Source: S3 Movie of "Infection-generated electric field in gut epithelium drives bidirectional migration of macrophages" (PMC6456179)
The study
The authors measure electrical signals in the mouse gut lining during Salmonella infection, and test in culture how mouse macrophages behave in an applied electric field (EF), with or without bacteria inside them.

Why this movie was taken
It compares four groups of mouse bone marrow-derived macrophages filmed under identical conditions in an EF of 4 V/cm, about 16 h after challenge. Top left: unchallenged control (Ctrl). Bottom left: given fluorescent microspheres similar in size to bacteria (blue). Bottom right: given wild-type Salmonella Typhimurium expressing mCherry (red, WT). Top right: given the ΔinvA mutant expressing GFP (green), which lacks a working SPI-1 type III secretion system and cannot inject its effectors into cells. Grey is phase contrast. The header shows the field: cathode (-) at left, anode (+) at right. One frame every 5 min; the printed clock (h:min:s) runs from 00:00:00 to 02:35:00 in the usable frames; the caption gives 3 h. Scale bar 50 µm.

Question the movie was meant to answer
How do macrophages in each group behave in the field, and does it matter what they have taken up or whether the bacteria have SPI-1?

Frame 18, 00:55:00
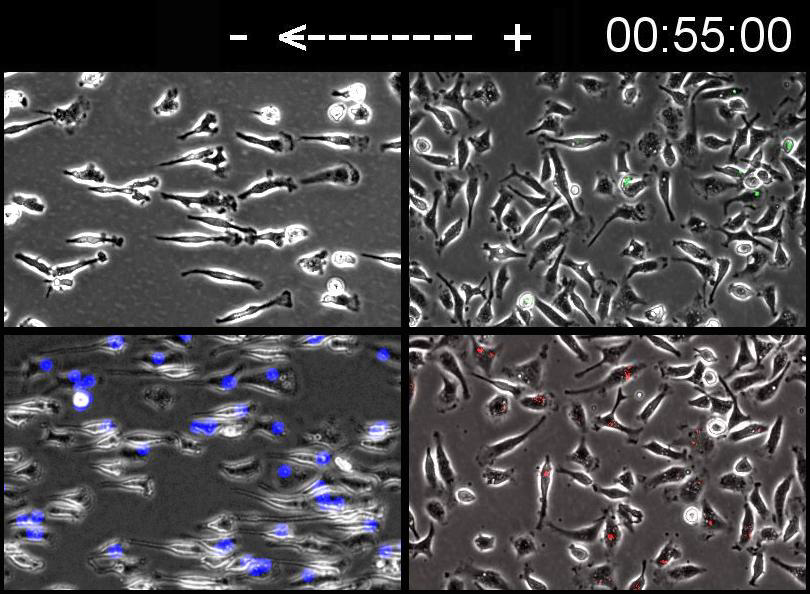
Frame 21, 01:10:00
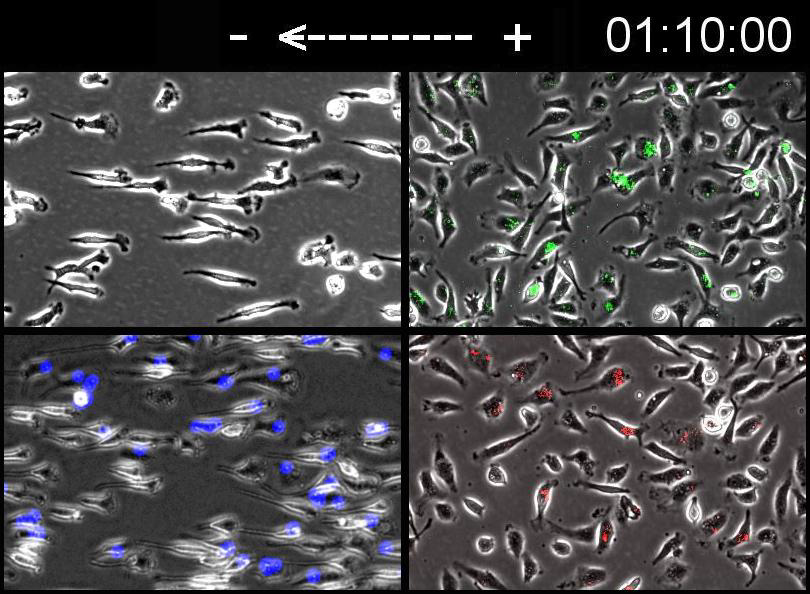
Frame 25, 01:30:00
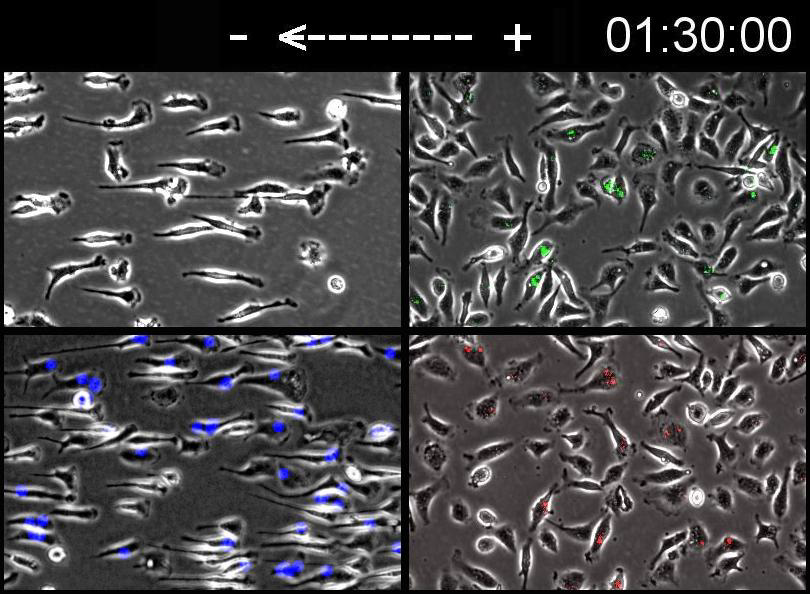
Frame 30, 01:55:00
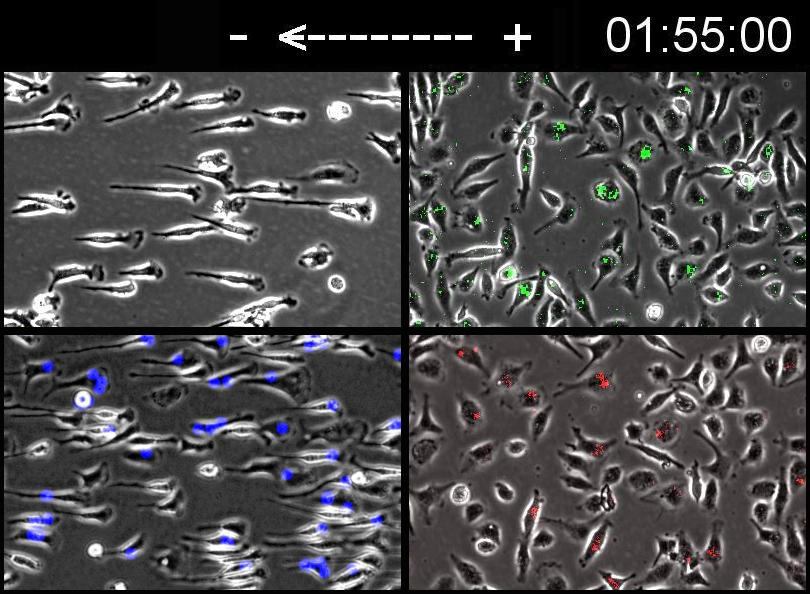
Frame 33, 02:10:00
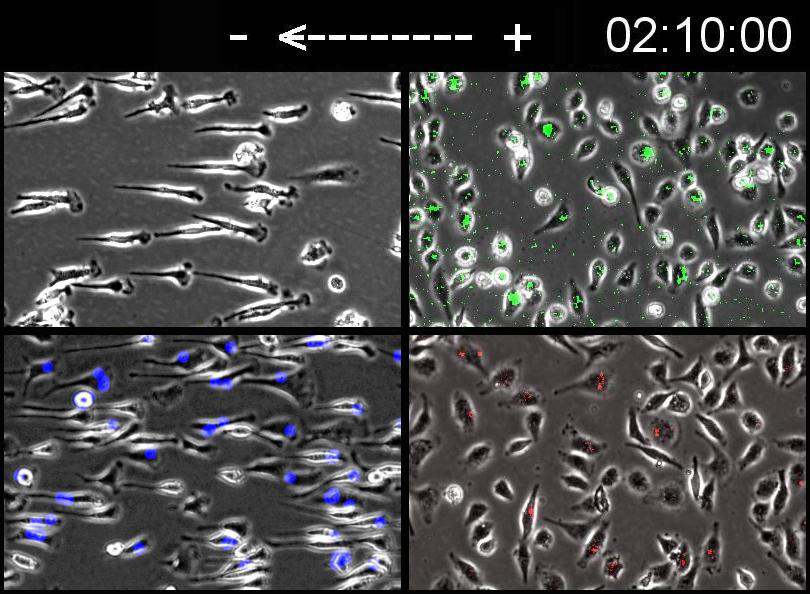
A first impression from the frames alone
Macrophages with no visible bacteria also lose anodal alignment and creep toward the cathode. In frames: from the outset unlabelled cells in both Salmonella groups lack the anode-facing axis of controls, and by 01:30 to 01:55 they move cathodally with their labelled neighbours, past debris that stays put. Inference: the switch may not require a bacterial load inside each cell. LPS, flagellin, released vesicles or cytokines from infected neighbours could reset field polarity across the population over 16 h. The simpler alternative is that many of these cells hold bacteria too dim or too few to detect, which is plausible because GFP visibility fluctuates widely.

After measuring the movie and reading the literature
Macrophages without visible Salmonella also skip the anode
In one film, 29 of 33 tracks of macrophages with no visible bacteria in a Salmonella-exposed well ended toward the negative electrode, whereas bead-free cells in a bead-exposed well all went to the positive one; whether those cells were truly free of bacteria was not tested.

The tests that would settle this claim, staining the dark cells for bacteria and filming exposed cells without a field, cannot be run on these files. What follows is about cells without visible bacteria, in one film.

Macrophages normally crawl to the anode, and the paper says those containing Salmonella turn to the cathode. In the wild-type well, tracks with essentially no mCherry ended cathodal in 29 of 33 cases, much like labelled tracks (12 of 14). In the beads well, bead-free cells went anodal in 13 of 13, so the method sees the opposite result. Debris stayed still. A linker-free measure keeps the sign but halves the speed of dark cells relative to bright ones. Of 19 hand-seeded dark cells, 15 ended cathodal and 4 anodal, and many moved under 3 µm: this is a slow creep, with exceptions.

For ΔinvA the cathodal claim fails: 13 of 21 dark tracks, p=0.38, and no bias under the strictest cut. Dark ΔinvA cells do differ from bead-free cells (p=2e-4), so they lack the anodal run. In neither well did unlabelled areas ever align with the field, so nothing was lost during the film, and wild-type drift began at once, not at 01:10.

Is a bacterium inside each cell unnecessary? The paper's figures lean that way but come from separate experiments: about 53% infected, 68 to 81% cathodal, and one shifted sialic-acid peak rather than two. Wells share a chamber during filming while controls still go anodal, so a bystander signal would have acted earlier (inference). LPS lowers macrophage sialic acid elsewhere. No cause was tested here.

The plain alternative is at least as likely. The mCherry is a genomic allele, the red display floor is clipped, GFP visibility varies over a hundredfold across frames, and flow populations overlap. Dark cells may hold dim, few or digested bacteria, and the faster drift of bright cells fits a dose effect. Crowding may also prevent alignment.

The paper tracks bead-free cells separately; I found no such split for Salmonella wells in the parts read. The 2022 follow-up could not be read. No other movie shows bacterial label, so there is no replicate.

Verdict: real for wild type, only loss of anodal migration for ΔinvA, timing wrong, bystander cause open.

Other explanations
1. DIM OR FEW BACTERIA IN 'EMPTY' CELLS (about 40%). For: mCherry is a genomic glmS::mCherry allele, filmed at 10x/20x with about 2 s exposures; the red display floor is clipped; flow populations overlap; brighter cells drift faster. Against: 29/33 dark tracks cathodal exceeds what a 53% infection rate predicts, but from different experiments.

2. BACTERIA TAKEN UP AND ALREADY KILLED OR DIGESTED (about 15%). Gentamicin throughout and low CFU at 16 h (Fig 3C; a check, Fig 2D) make it possible. Untested.

3. CROWDING. Salmonella fields have 60 (ΔinvA) and 54 (WT) detections per frame v 36 Ctrl and 47 beads. Could prevent alignment; does not easily give a cathodal sign. Low, not excluded.

4. CELLS SIMPLY UNRESPONSIVE. Not separable from reversal in dark ΔinvA cells. Neuraminidase cells drift +0.11±0.08 and low-pH cells -0.36±0.10 px/frame, so a slight cathodal creep can accompany an impaired response. WT dark patches drift more consistently, but no BMDM field-off film exists; Fig 2E shows random directions without field in peritoneal macrophages.

5. STAGE DRIFT OR FLOW. Rejected for WT by 41 static debris tracks; only 5 in ΔinvA.

6. TRACKER OR LABEL ERROR. Real, but the linker-free method keeps the WT sign.

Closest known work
Nearest opened: PMC6456179 (source). Same: Salmonella wells switch toward the cathode. Differs: assigned to Salmonella-containing cells. Left as new: WT cells without VISIBLE bacteria also end cathodal, in one film.

PMC13111032 (opened): LPS lowers sialic acid on THP-1 monocytes and macrophages and releases sialidase into medium. A possible bacteria-free route; no field, no infection.

PMC11445056 (opened by keyword): electric cues place enterobacteria; no bystander macrophages in the passages returned.

PMC8788700 (Infect Immun 2022, surface glycans and the directional switch independent of NanH; title): attempted, not available. It may contain this result.

Seen only as search openings: PMC7079032 (LPS-activated microglia desialylate), PMC6242960 (bystander dendritic cells hyper-activated by Salmonella), PMC11021425 (SteC drives macrophage migration).

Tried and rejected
Onset at frames 21-31: rejected for WT (drift from frames 7-13). Stage drift: rejected for WT. Orientation 'lost' over time: it never formed. Cathodal migration of dark ΔinvA cells: not established. GFP-negative in one frame: unusable, gain fluctuates. Recovering dim mCherry below the display floor: impossible. Long automatic tracks as single cells: partly unreliable, so checked by patches and hand seeds. S1 direction: unverified, not used.

